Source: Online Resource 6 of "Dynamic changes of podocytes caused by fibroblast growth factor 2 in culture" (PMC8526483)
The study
The authors grow podocytes (visceral epithelial cells of the kidney glomerulus) out of glomeruli isolated from male Sprague Dawley rats. The cells are replated on laminin-521 in medium with all-trans-retinoic acid, a culture method previously established to restore their specific shape: a cell body with primary processes that interdigitate with those of neighbours. They then test what FGF2 does to these cells.

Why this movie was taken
It is the 40 ng/ml FGF2 condition; companion movies show no FGF2 and 10 ng/ml. FGF2 is present for the whole movie, from day 6 to day 8 of subculture (48 h). It is a single greyscale phase-contrast field with no fluorescent markers; the cells are not genetically modified. One image was taken every 10 min, played at 15 images per second. Scale bar 50 µm. No clock is printed.

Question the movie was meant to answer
How do the cell bodies and primary processes of podocytes behave over 48 h in the presence of FGF2?

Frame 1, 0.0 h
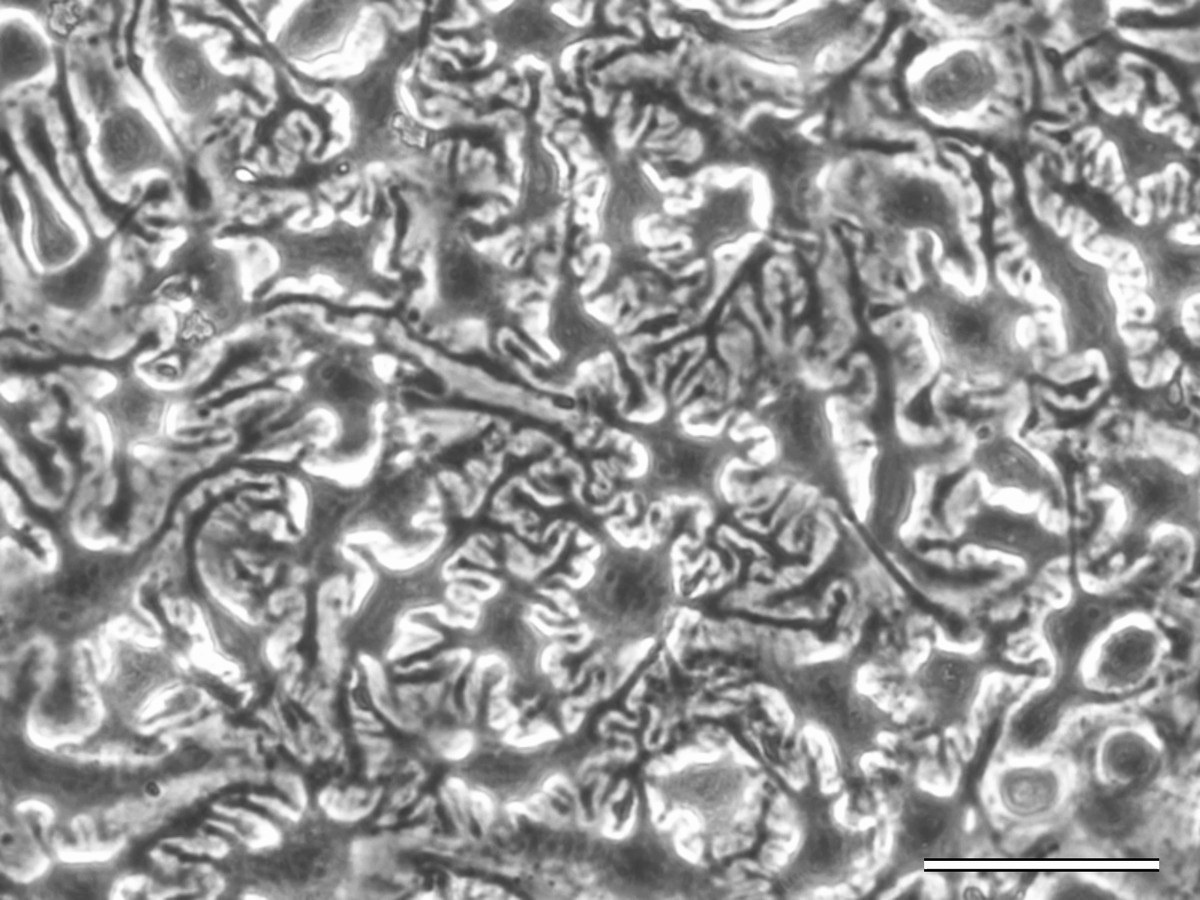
These podocytes have rebuilt much of the branched shape they have on the glomerular capillary. There, each cell body sends out primary processes, whose finer foot processes interlock with those of neighbouring cells; slit diaphragms bridge the gaps and form part of the filtration barrier. Here laminin-521, the main laminin of the mature glomerular basement membrane, supplies the adhesive cue, and retinoic acid favours differentiation.

At the start, broad cell bodies taper into long, dark processes, which divide into short, folded branches packed between those of adjacent cells. The phase haloes along these edges suggest that bodies and processes stand up from the substrate with steep sides, while paler sheets between them are probably thinner, flatter cytoplasm. A few compact, strongly haloed bodies near the margins of the field are rounder and thicker than the rest; one still frame cannot show whether they are rounding up or simply tall. Slit diaphragms and foot processes in the strict sense cannot be identified at this resolution.

The experiment asks whether FGF2, which signals through receptor tyrosine kinases and can alter adhesion, the cytoskeleton and proliferation in other cells, leaves this architecture static or makes bodies move and processes retract, extend or re-pair. This frame is the baseline: a crowded, elaborately interdigitated layer, with no response yet to judge.

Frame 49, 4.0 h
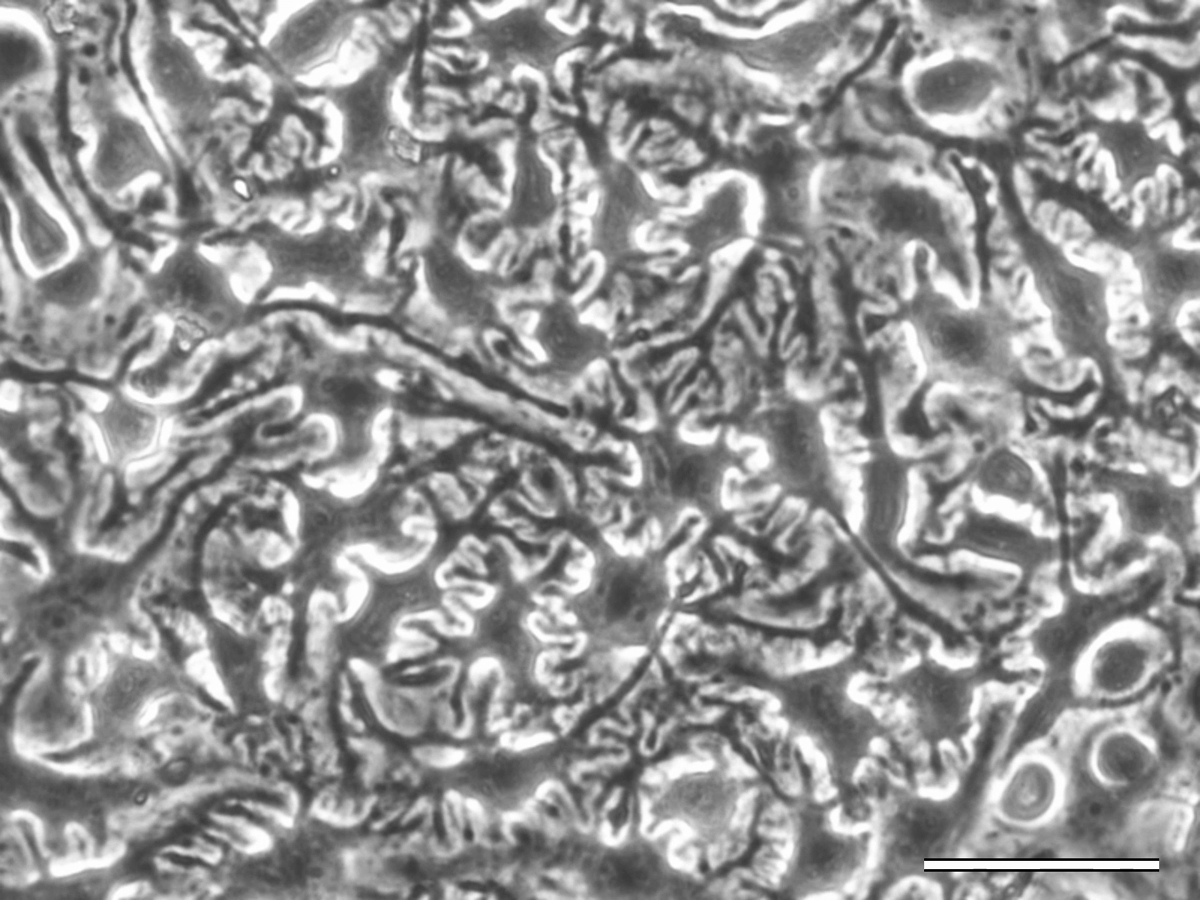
Over these four hours the podocytes keep their overall architecture while remodelling its finer parts. Cell bodies and most long primary processes can still be matched to their starting positions, but many short branches have changed their folds. Toward the lower left, some bunched folds open into broader, smoother lobes, and nearby a cell margin becomes a sharply outlined polygon. The fan of branches near the centre keeps its plan while its tips shift.

Such slow, local reshaping probably reflects actin turnover and renewal of adhesions to laminin, with neighbours adjusting along shared borders. It cannot yet be attributed to FGF2, because podocytes without it may do the same.

The compact, haloed cells at the lower right stay rounded throughout. Mitotic rounding in cultured mammalian cells usually lasts an hour or so, so these are more likely persistently tall or loosely spread cells than dividing ones. I see no division or detachment.

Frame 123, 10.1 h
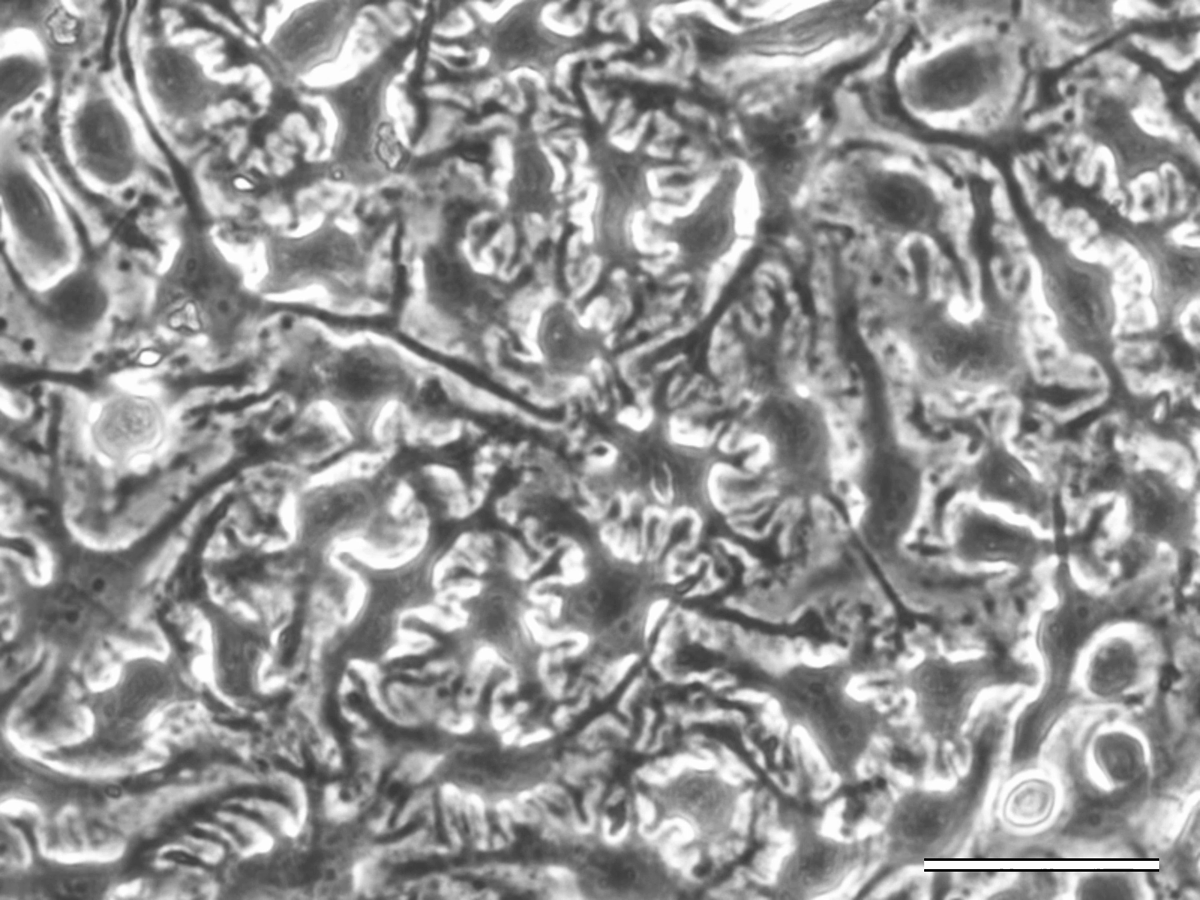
The podocytes are now simplifying some of their shared borders while keeping others, so remodelling has gone beyond shifting folds. Beside the polygon at the left, finger-like lobes withdraw or flatten, one just above it within about the first three hours. The lower of two parallel processes running toward the centre fades while its partner persists. The central fan loses branches, and to its lower right a branched patch gives way to smoother, paler cytoplasm crossed by one thin process. Yet the lobed cell below the centre and the comb-like folds at the lower left endure.

Loss of short branches probably means local actin disassembly and weaker adhesion, or spreading by neighbours. Total process length is down by about a tenth from the start, in all four quarters of the field. In the companion field without FGF2 it has not fallen by this time, so an early FGF2 effect is plausible, though the difference is still small and rests on one field each.

The polygon loses its corners and gains concentric rings, as does one compact cell at the lower right. Both probably become taller and domed, by rounding or swelling, although the polygon could instead be a bulge of fluid between cells. Neither divides or detaches.

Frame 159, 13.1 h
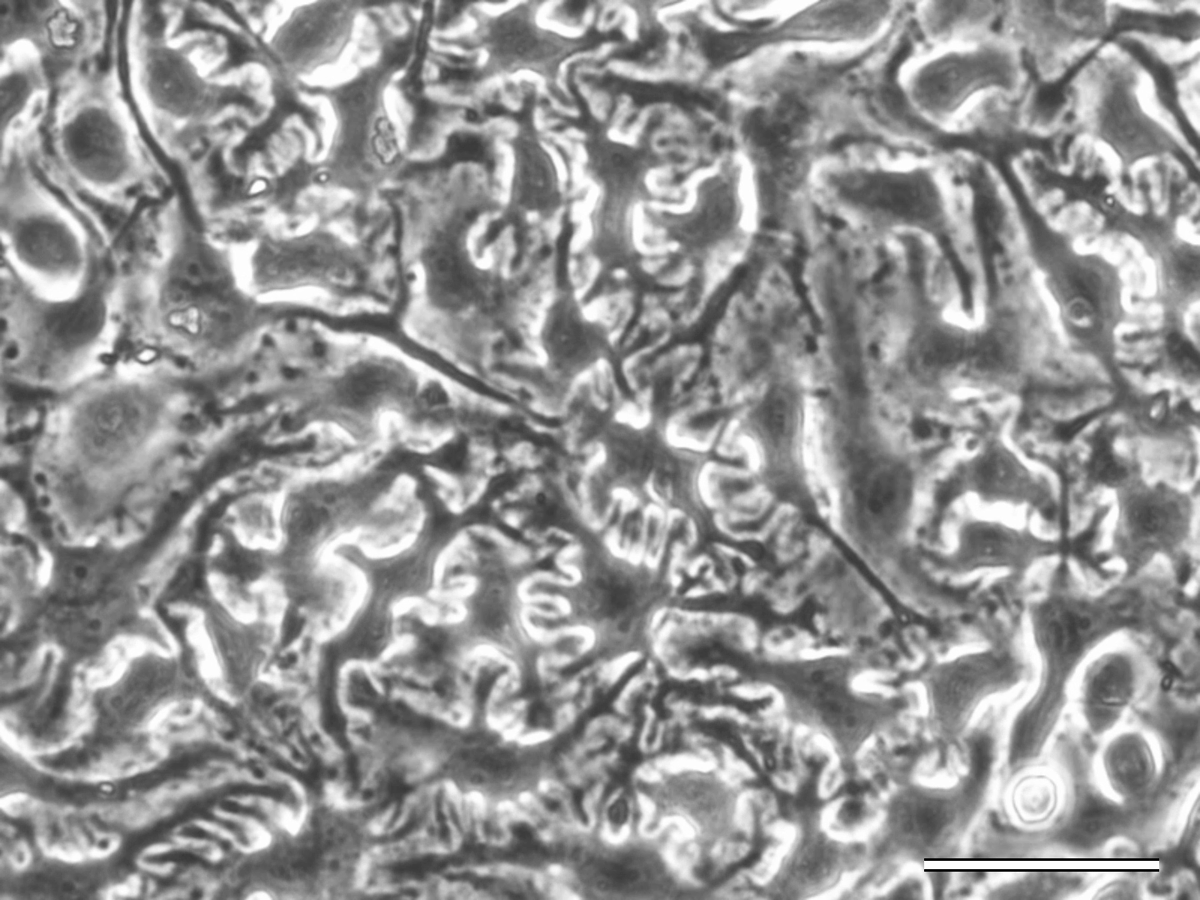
The domed cell at the left now settles back onto the laminin and spreads. Between about 11 and 12.6 h its bright rim breaks up and fades, leaving a broad, granular sheet around a nucleus-like disc. This favours a cell over the fluid bulge I proposed. Its earlier rounding was therefore reversible and not a step toward detachment; renewed adhesion and falling cortical tension probably drive the flattening. I see no second daughter, and its several hours of rounding fit ordinary mitosis poorly, although division of the nucleus alone would be hidden by the dome. The dark process crossing just above it fades as it spreads, either retracting or merging into thinner cytoplasm. The ringed cell at the lower right stays domed.

Elsewhere remodelling runs both ways. At the upper right a body gains a sharper outline as its descending process becomes longer and better defined, while the broad process beside it pales. Near the centre, folds align into clearer combs. These gains are outweighed: total process length is now about 17% below the start and has fallen in every quarter of the field, while it stays level in the companion movie without FGF2. Simplification is thus general, with local exceptions, and probably depends on FGF2.

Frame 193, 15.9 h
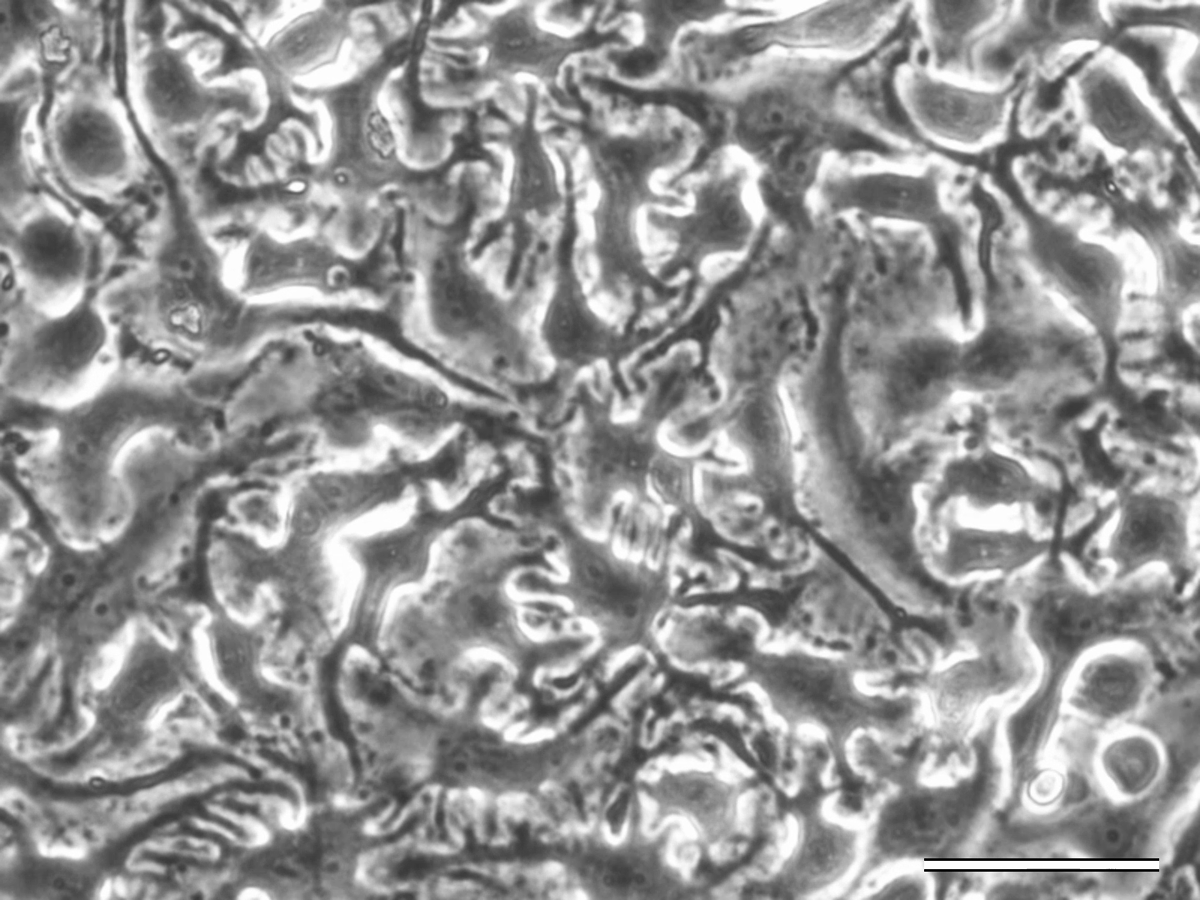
The recently spread cell at the left now gives up its flat, granular sheet and takes a lobed podocyte-like form. Its pale margin breaks down from about 14 h, and by 14.5 h a notch opens on its inner side. By 15.9 h the notch is a smooth, steep edge beside a blunt lobe, with the body continuous with a dark band above. Spreading was therefore a transient step, with local actin contraction and uneven adhesion probably carving the new border. About 14.4 h it shows two dark, nucleolus-like spots some 12 µm apart, so it may hold two nuclei, or one with two nucleoli. A smooth pale patch opening beside it could be very thin cytoplasm or exposed laminin.

The lobed cell below the centre smooths its upper and left margins but keeps its comb of folds on the right, and its left neighbour's process narrows. Most primary processes persist; it is chiefly the short side branches that go, and total process length is now about a quarter below the start.

The small ringed body at the lower right shrinks after about 15 h; I called it a domed cell, but a bleb, fragment or dying cell is now equally plausible. Its two compact neighbours remain rounded.

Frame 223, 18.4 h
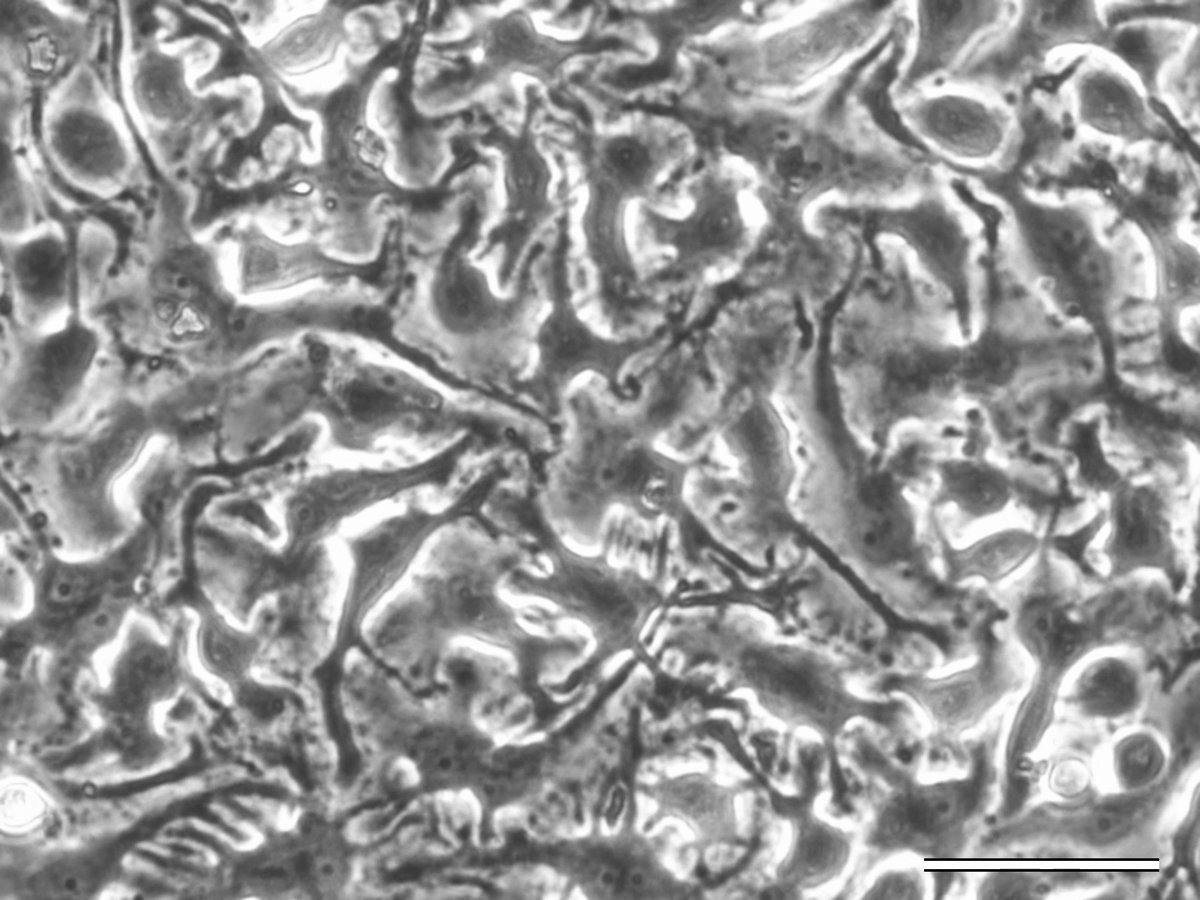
The podocytes are now building primary processes out of flatter cytoplasm while dismantling others. Right of centre, a broad, pale extension darkens and narrows from its upper end after about 16.3 h. By 18.4 h it is a slender, steep-sided process tapering up from a body that has hardly moved. Its margins probably withdraw by actomyosin contraction, gathering cytoplasm around a core of microtubules and intermediate filaments, which podocyte primary processes are known to contain (PMC4598083), though no marker shows this. Just above, the block-shaped cell draws out into a wedge that runs smoothly into its descending process.

The oblique process to their left does the opposite, losing its continuous dark shaft mainly after 17.5 h, by retracting or flattening. Gains and losses no longer balance over the two and a half days of culture seen so far as hours: total process length stays more than a quarter below the start, with little further net change in this interval.

At the upper left, rounded bodies become angular, consistent with renewed tension on adhesions or neighbours. The folded comb below the centre persists. I see no division. The companion field without FGF2 keeps its process length, so the overall loss probably depends on FGF2, though no single event here can be credited to it.

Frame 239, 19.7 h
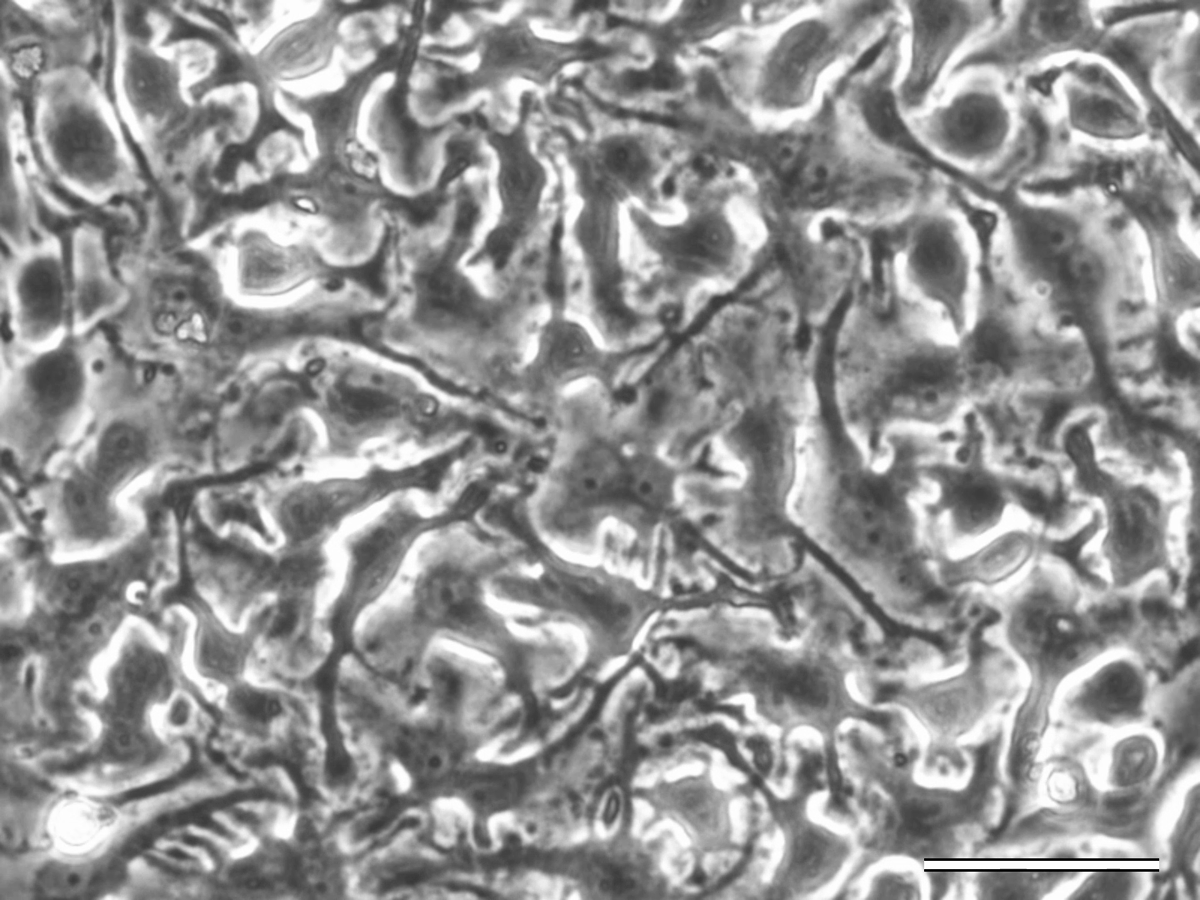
The podocytes are reshaping their cell bodies as well as their processes, and some recent changes prove reversible. Right of centre, the wedge-shaped cell steadily draws its sideways arm toward the body, leaving a thin, hooked remnant. By 19.7 h it is a compact teardrop with a tapered lower tail. Cortical actomyosin is probably pulling in weakly attached cytoplasm, while the tail may be held by remaining adhesions. Below it, the newly formed slender process keeps its shaft but loses its fine upper end, so process building did not secure a lasting extension there.

The oblique process to the left regains a nearly continuous dark shaft from about 19 h. The loss I described was therefore probably temporary flattening or thinning, not permanent retraction. The angular bodies at the upper left become oval again, whereas one steep-sided body left of centre spreads flatter. The comb below the centre persists. These opposing changes suggest locally controlled tension and adhesion. Their pace has quickened: the field now changes about three times as much per hour as in its first hours, while the companion field without FGF2 keeps its slow starting pace. Faster remodelling is thus probably a response to FGF2, although one field of each cannot prove it.

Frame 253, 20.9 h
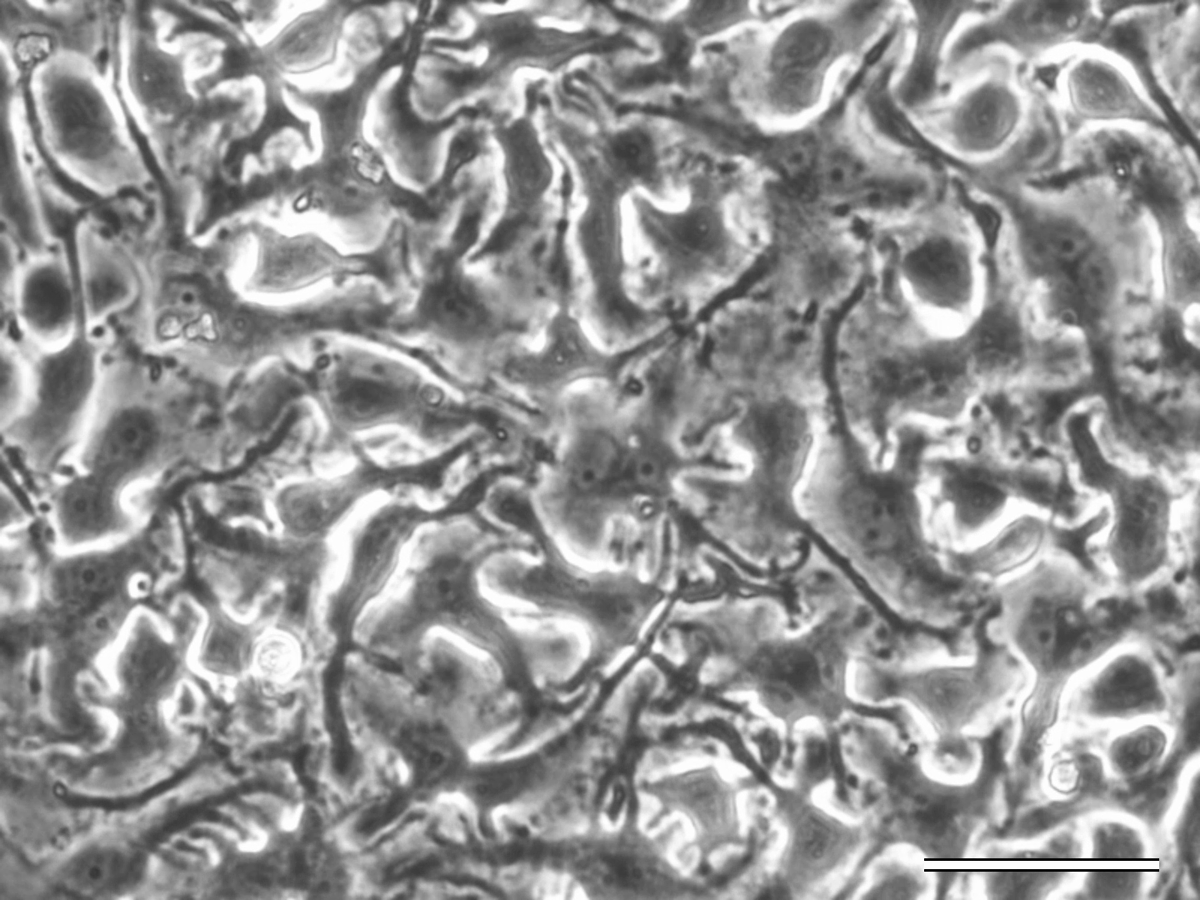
The podocyte right of centre completes its retraction. The teardrop draws in its tapered tail and by 20.9 h is a steep-sided oval, so any adhesions holding that tail did not last; cortical contraction probably outpaced them. Just to its left, the slender process regains a thin, beaded upper extension, either by regrowth or by thickening of a strand too thin to see earlier, so the loss of that end was not final.

At the left, the cell that had spread and become lobed keeps its inner notch beside an older forked process. It now shows two nucleus-like discs about 15 µm apart, each with a dark nucleolus. It may be binucleate, as podocytes become in rats given repeated FGF2 injections (PMC3624791), but two overlapping cells are not excluded, and its earlier rounding hid how many nuclei it had. The compact cell at the lower right loses its rings and darkens, which suggests a modest change in thickness.

The bright sphere travels about 55 µm from the lower left, most of it in two steps after 19.9 h. This is probably one loose, perhaps dying cell drifting over the layer; the processes beneath remain intact.

